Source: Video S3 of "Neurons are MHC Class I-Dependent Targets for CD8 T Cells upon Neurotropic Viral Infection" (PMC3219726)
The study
The authors grow cortical neurons from Lewis rat embryos, infect them with Borna disease virus (BDV) for 14 days, add CD8 T cells freshly sorted from BDV-infected Lewis rats, and film how the two cell types behave together.

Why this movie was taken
Here the CD8 T cells come from the cervical lymph nodes of an infected rat, for comparison with brain-derived ones, and the neurons are BDV-infected. Neurons are loaded with calcein-AM (green, fills live cells); T cells are stained with the membrane dye PKH-26 (red). The lines are trajectories of T cells tracked by Imaris software, coloured by time; the paper gives blue for the start and yellow for the end, but does not explain the red, orange and white also seen. The round red spots may be software markers placed on the T cells. Single panel, confocal, 10X objective, 37°C, about one image every 20 s; the printed clock runs from 0 to about 34 min. Scale bar 100 µm.

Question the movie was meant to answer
How do lymph node CD8 T cells move, if at all, when placed on infected neurons?

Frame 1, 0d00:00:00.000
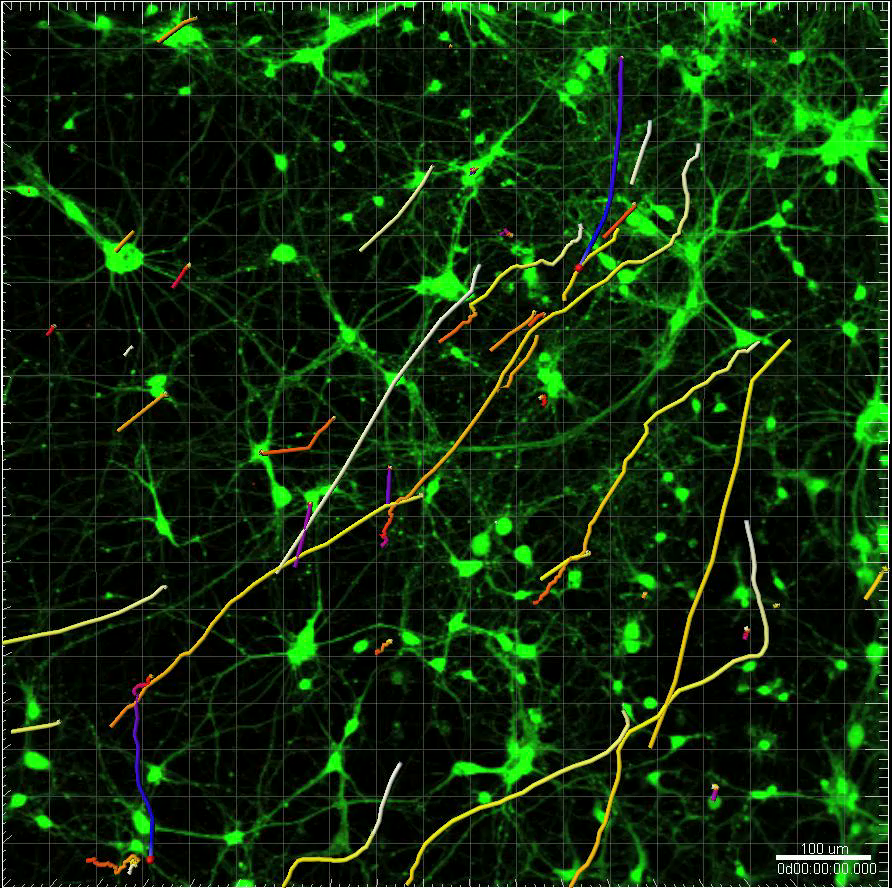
Cortical neurons infected with Borna disease virus (BDV) share this culture with CD8 T cells from an infected rat's cervical lymph nodes, where T cells are primed. BDV replicates in neurons largely without killing them, and these neurons still look healthy: their somata, some clustered, retain calcein, so their membranes are intact, and a dense neurite web links them. In general, a CD8 T cell crawls and scans surfaces with its receptor; viral peptide on MHC class I can make it stop, form a synapse and kill. Neurons normally carry little MHC class I, so the test is whether node-derived cells search this network, settle on it or pass by.

At time zero no response can have occurred yet. Only two T cells are clearly marked, each at the start of a path; the other drawn paths belong to later times. These paths already forecast mixed behaviour: some T cells will stay within a few tens of micrometres, while others will cover hundreds. Several long paths are smooth, cross neurites without following them and share one diagonal axis. That could be directed crawling, but loosely attached cells carried by fluid is at least as likely. Speed and stopping at neurons should help separate the two.

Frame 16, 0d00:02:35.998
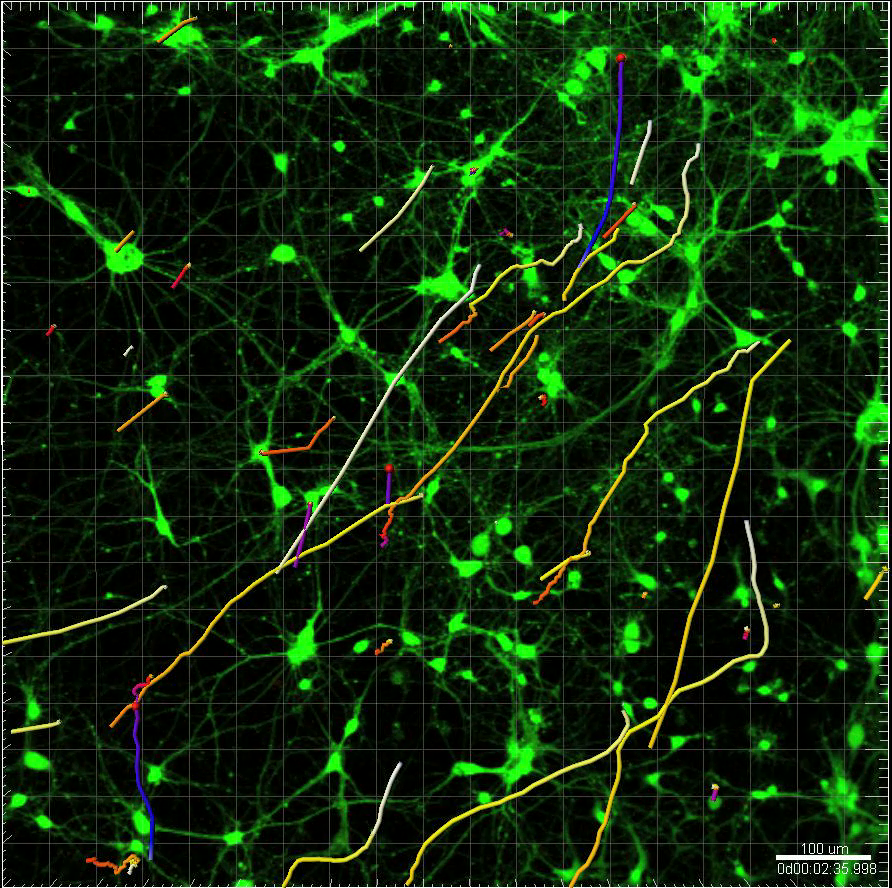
The two marked T cells are most likely being carried by a dying current rather than crawling. One covers about 220 µm and the other about 160 µm, but not at an even pace: both race at about 200 to 350 µm/min in the first 20 seconds, fall below 100 by one minute and reach about 20 or less by two. T cells crawling in lymph nodes average a little over 10 µm/min [PMC4865483]. The cells lie far apart, head almost the same way across neurites and slow together, as a fading disturbance acting on poorly attached cells would make them do.

The first cell then stops at the end of its drawn path and stays there, so it has probably been caught by the neurite layer. The second nears the convoluted part of its path, still creeping. A third T cell comes into view at about two minutes, runs some 37 µm the same way within 40 seconds and halts. Another marker flickers on and off over a neuronal soma; it does not travel, so it may be a weakly detected cell resting there. Neurons keep their calcein and shape, so there is no sign of killing.

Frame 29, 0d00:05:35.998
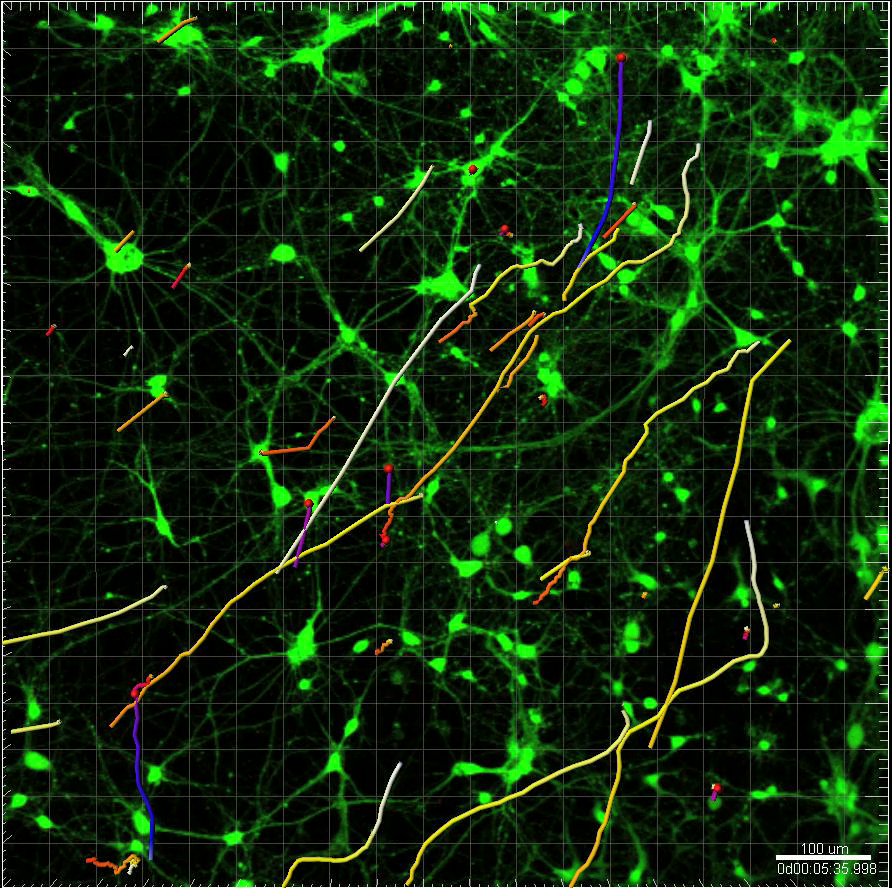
T cells now halt soon after they come into view, as if they settle from the medium, are carried briefly and then catch on the neurite layer. A newly marked cell runs about 68 µm in one minute, slowing from 94 to 42 µm/min, and stops; another shifts about 14 µm and stops. Both head the way the first cells did. The shortening runs fit a weakening current meeting growing adhesion.

The second T cell, which had averaged about 60 µm/min, advances only some 12 µm in three minutes. That is within crawling range, though residual drift is not excluded. The first and third cells remain at their path ends, where they are still detected with shifts of about a micrometre or less, so they really are held.

Five more T cells are marked by now. One lies over a neuronal soma, where its marker comes and goes without moving. Antigen recognition could hold such cells, but so could nonspecific adhesion or poor motility. The neurons beneath keep their calcein and neurites, so contact has caused no visible membrane damage.

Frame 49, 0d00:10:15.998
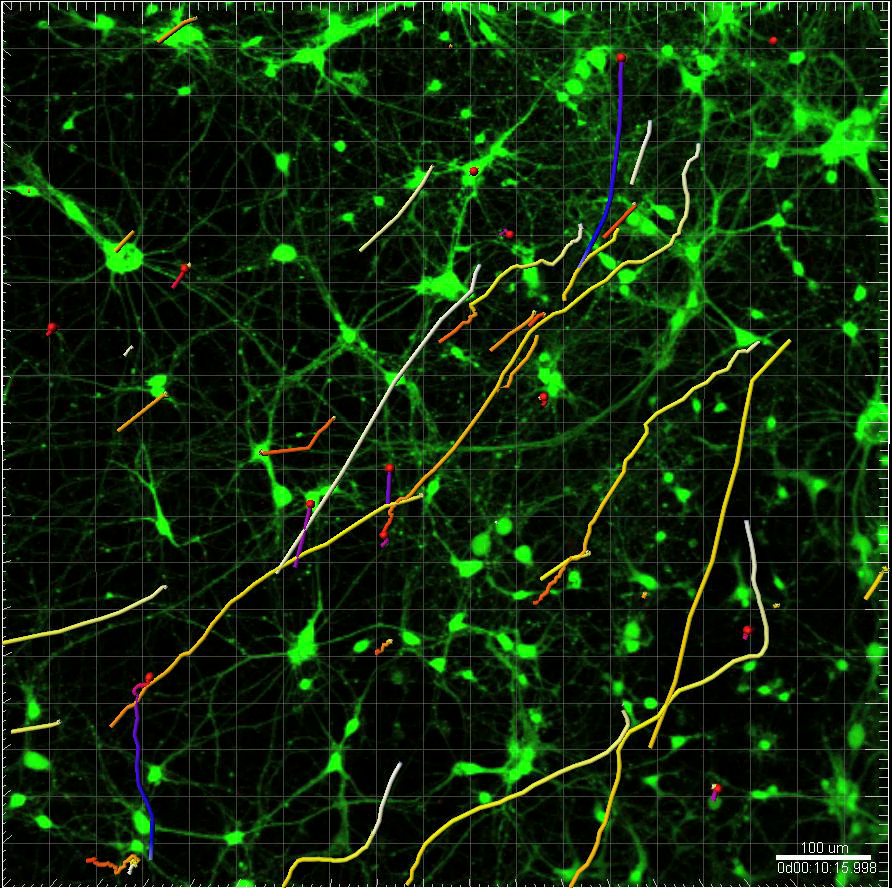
Most of the marked T cells are now anchored, and the current that moves the rest is weaker and has changed direction. The second T cell turns and advances about 20 µm in 4.7 minutes, roughly 5 µm/min. A newly marked cell far away covers a similar distance within about a minute, at up to 34 µm/min, then stops. Both move on the same diagonal, turned well away from the heading of the earlier cells. Such a shared turn fits veering fluid better than two separate searches, although weak crawling by the slower cell remains possible.

Five more T cells are marked, and after at most a short shift each stays within a micrometre or two of one place, including some with no soma beneath. That makes general stickiness or low motility at least as plausible as arrest on viral antigen. The marker over the neuronal soma still comes and goes at the same place, which fits a cell that stays but is poorly detected; staying alone does not show a synapse.

No marked cell is travelling rapidly along the long paths, so those journeys must come later. The infected neurons retain their calcein and neurites, so there is still no visible killing.

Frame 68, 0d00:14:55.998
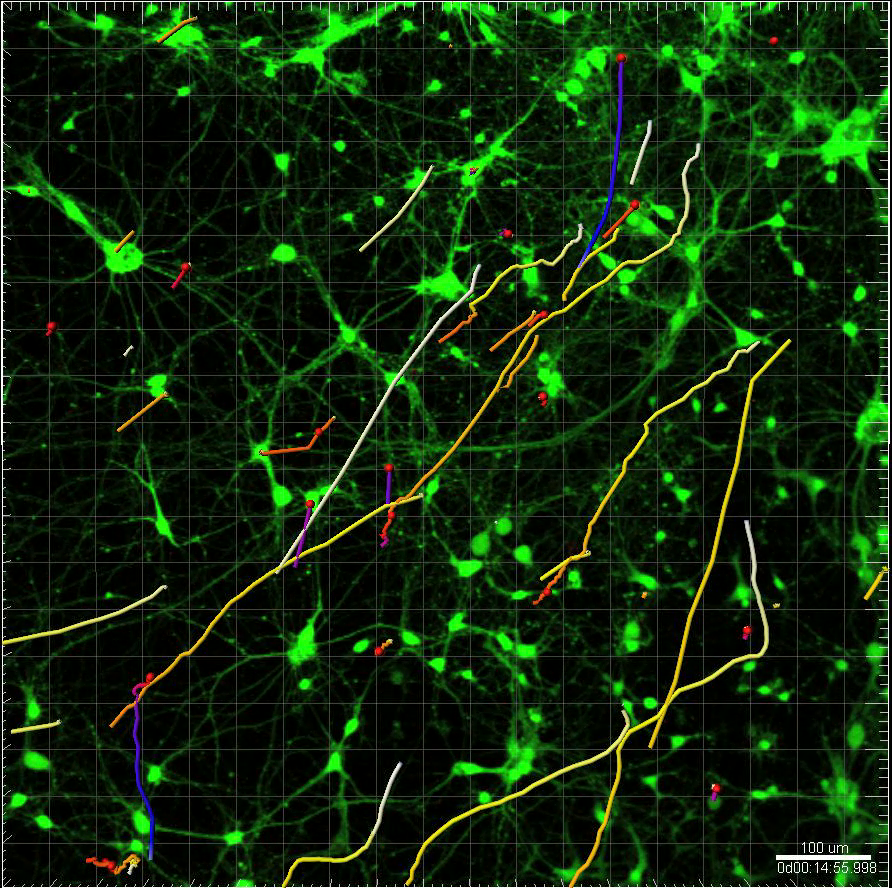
New T cells keep arriving, and most follow the same sequence: a short run, then arrest. One covers about 46 µm in 40 seconds, at first over 100 µm/min, and stops; another shifts about 18 µm in the same way and stops. A cell marked late in the interval moves some 20 µm in its first 20 seconds. These bursts are too fast for typical crawling and point to roughly the same side of the culture, so the current still moves loose cells. About 15 cells are by now held in place.

Two cells move more slowly, about 20 µm each over two to five minutes on wavering paths. That is crawling pace, but they share the heading, so gentle drift would also serve. The second T cell, which had turned this way, is now fixed.

Markers also flicker at two neuronal somata, each at one unchanging spot and each seen there before, so something is probably lodged at both sites. A drawn path links one of these spots to a T cell first seen some 50 µm away; tracking has more likely joined two objects than followed one cell leaving. The neurons beneath both sites retain calcein, so neither contact has visibly lysed its neuron.

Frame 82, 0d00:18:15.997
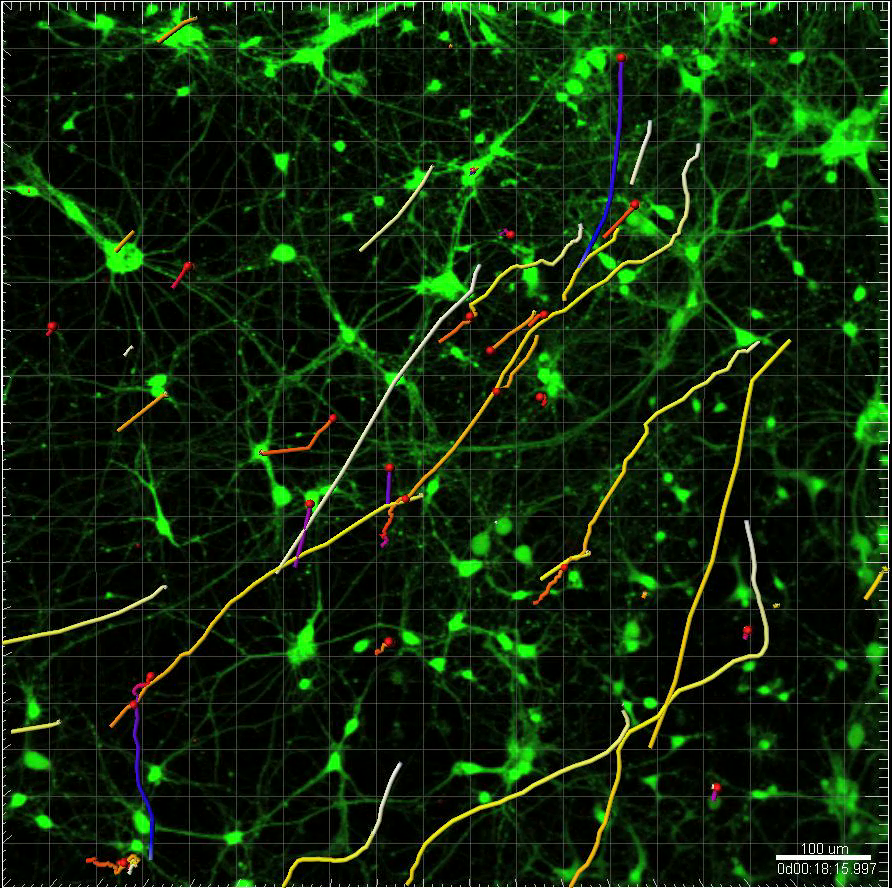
The mobile T cells now show two gaits: slow, wavering travel and brief fast transport. Three wavering cells advance about 30, 22 and 13 µm in 3.3 minutes (roughly 4 to 10 µm/min), within crawling range. Two newly marked cells are faster. One covers about 35 µm in 40 seconds, at up to 78 µm/min, and the other about 42 µm in a minute, and both then nearly halt, which suggests loose cells being carried and caught again, though a tracking jump could mimic it. All move toward broadly the same side of the culture. The slow cells may be rolling or tethered weakly rather than searching, as nothing in their movement points to particular neurons.

Another cell covers about 20 µm in the first 40 seconds and then stays fixed. It joins about 15 T cells that hold still to within a micrometre or so, the majority of those marked. Arrest soon after arrival is therefore the commonest outcome, and continued travel the exception. The infected neurons keep their calcein and neurites, so there is still no visible lysis.

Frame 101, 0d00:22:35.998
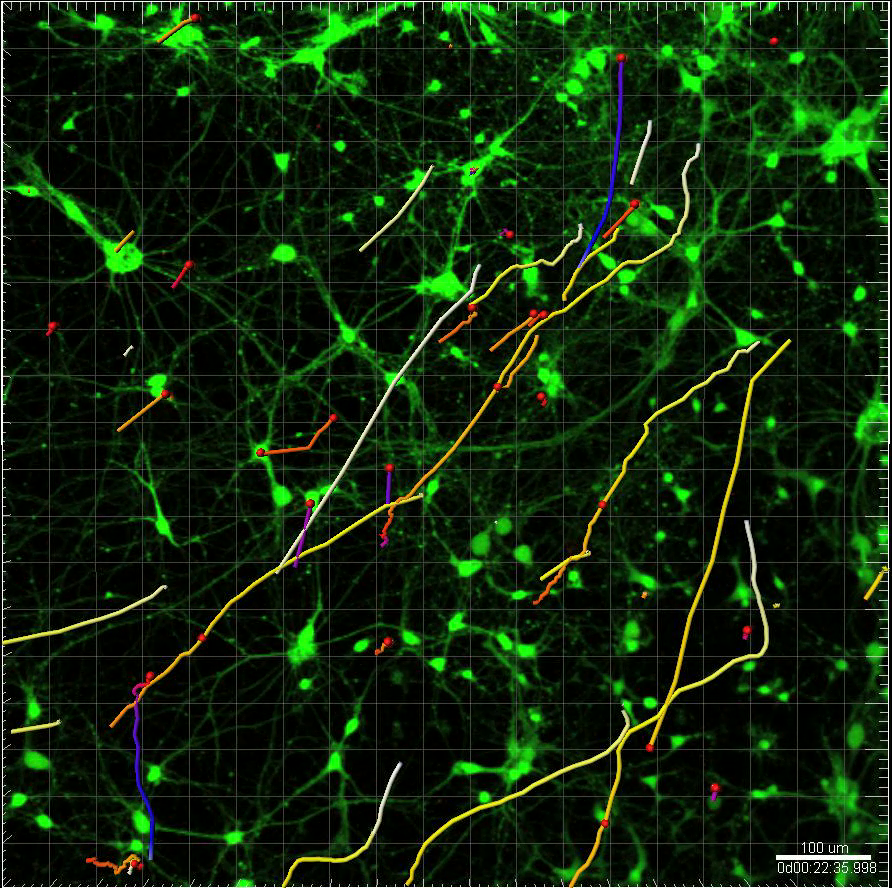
The loosely held T cells are being swept along faster, while most T cells stay anchored. Three cells from the last view now travel roughly 155, 100 and 75 µm in 4.3 minutes, about 18 to 36 µm/min, and at least the first two speed up toward the end. Wavering has given way to longer runs on one diagonal across neurites. Newly marked cells join the same movement: one runs about 60 µm and another about 47 µm before each stops, and a third covers some 73 µm before it is lost. A shared speed-up and heading fit renewed drift acting on weak adhesions better than separate searches, although fast crawling remains possible. The heading leans to one side of that taken by the first two T cells, as a shifting current could produce. About 20 cells hold still nearby.

One cell behaves differently. After advancing at under 10 µm/min it curls round beneath a neuronal soma and lingers, while others stream away. It is a better candidate for true crawling.

A marker shows again over a neuronal soma at a spot where one has appeared since the start, so this is no new arrival; whether a T cell is engaged there is unproven. The neurons retain their shape, with no visible lysis.

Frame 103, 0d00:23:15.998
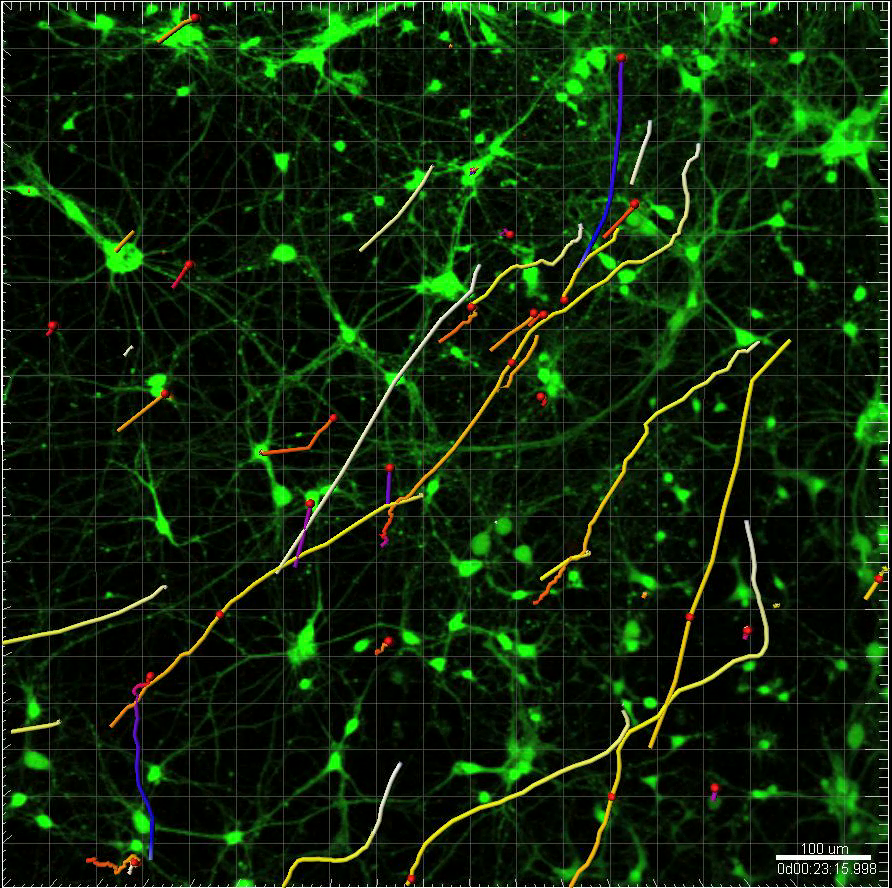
The loose T cells are now behaving like particles in a common current. Three cells hundreds of micrometres apart each move about 29 µm in 40 seconds (roughly 45 µm/min), all toward the same side of the culture. A fourth, first marked in the previous view, covers about 140 µm at an even pace, over 200 µm/min. Amoeboid crawling does not normally approach that, so this cell is probably suspended, unless tracking joined different cells. Fluid moves more slowly close to a surface, so the slower three may be rolling over neurites or briefly tethered. The fast crawling I left open at 22 minutes now looks less likely. The anchored cells, still the majority, do not shift, so the neurite layer itself is not moving.

The marker over a neuronal soma is absent again, but it has come and gone at that spot from the start, so a detection gap is more likely than a cell leaving. Markers have appeared on three other paths, two edging the same way. The neurons retain calcein and their neurites.

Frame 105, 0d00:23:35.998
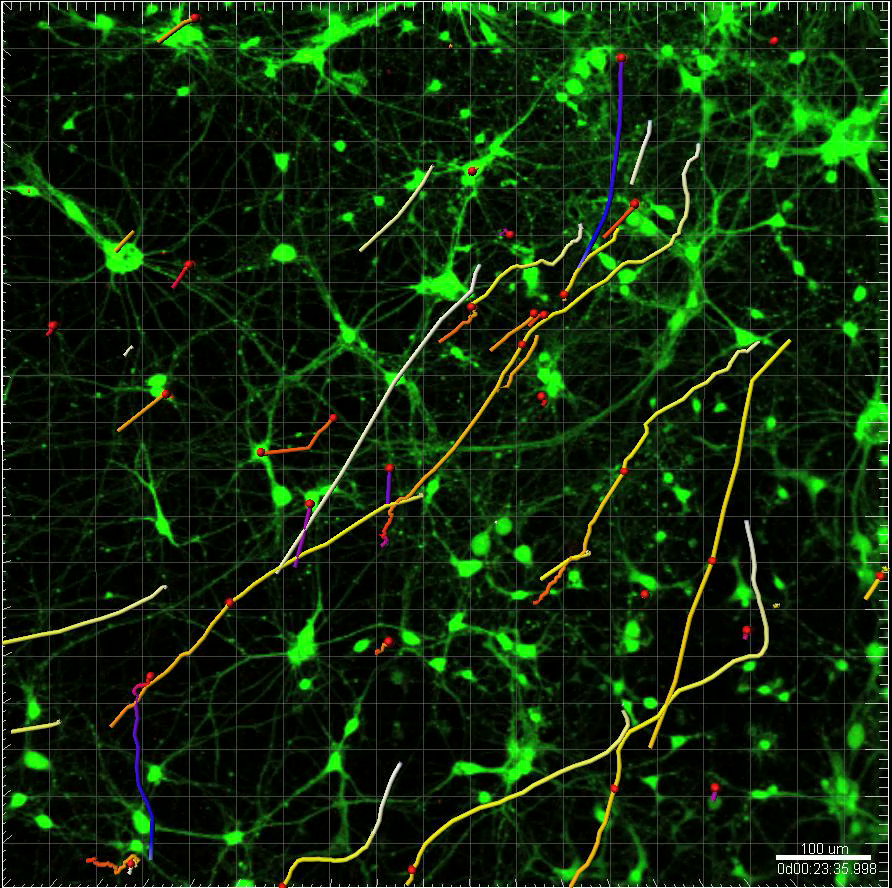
The loose T cells keep moving with the current, but their speeds now diverge, as intermittent sticking to the neurons would produce. The three that had matched at about 45 µm/min cover about 17, 23 and 9 µm in 20 seconds, or roughly 50, 70 and 27 µm/min, all toward the same side of the culture. The fastest cell advances another 63 µm, near 190 µm/min. Sustaining that speed over successive images makes a chance tracking jump less likely and supports suspension rather than crawling.

The marker over one soma has returned at its usual spot, which supports a detection gap rather than departure. A second soma is marked as well, again at a place where a marker has flickered since the first minute. Both may be T cells that were there from the outset, or bright specks in the somata that only sometimes pass for one. If they are T cells, their staying could reflect recognition or mere stickiness, and both neurons still retain calcein.

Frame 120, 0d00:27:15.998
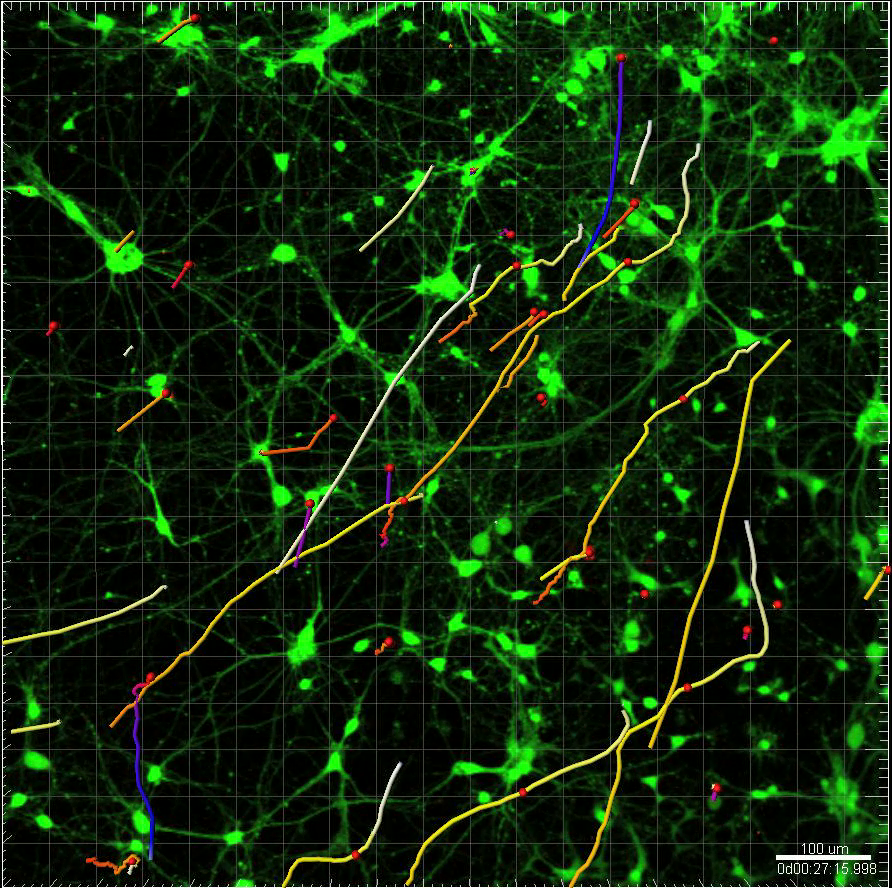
The current still carries the loosely held T cells, but their differing speeds suggest each is slowed by its own grip on the neurons. Seven cells advance roughly 65 to 215 µm in 3.7 minutes (about 18 to 58 µm/min), all toward the same side of the culture, crossing neurites and passing somata; an eighth covers about 90 µm before it is lost. Most of these are faster than typical crawling, and even the slowest shares the heading, so weakly braked rolling or drift explains them better than a search for viral antigen. The fastest cell stays well above 100 µm/min until its path ends and it is lost, as a suspended cell might be.

Another cell is carried about 59 µm in 40 seconds, then held. It could have caught on neurites; antigen recognition is unproven. It joins more than 20 T cells already anchored. The cell that curled round beneath a soma keeps shuffling within about 10 µm and does not follow the stream, so it is gripping and may be scanning.

The two somata are marked repeatedly through this interval but not at its end, in keeping with intermittent detection of stationary objects. The neurons beneath retain calcein, with no visible lysis.

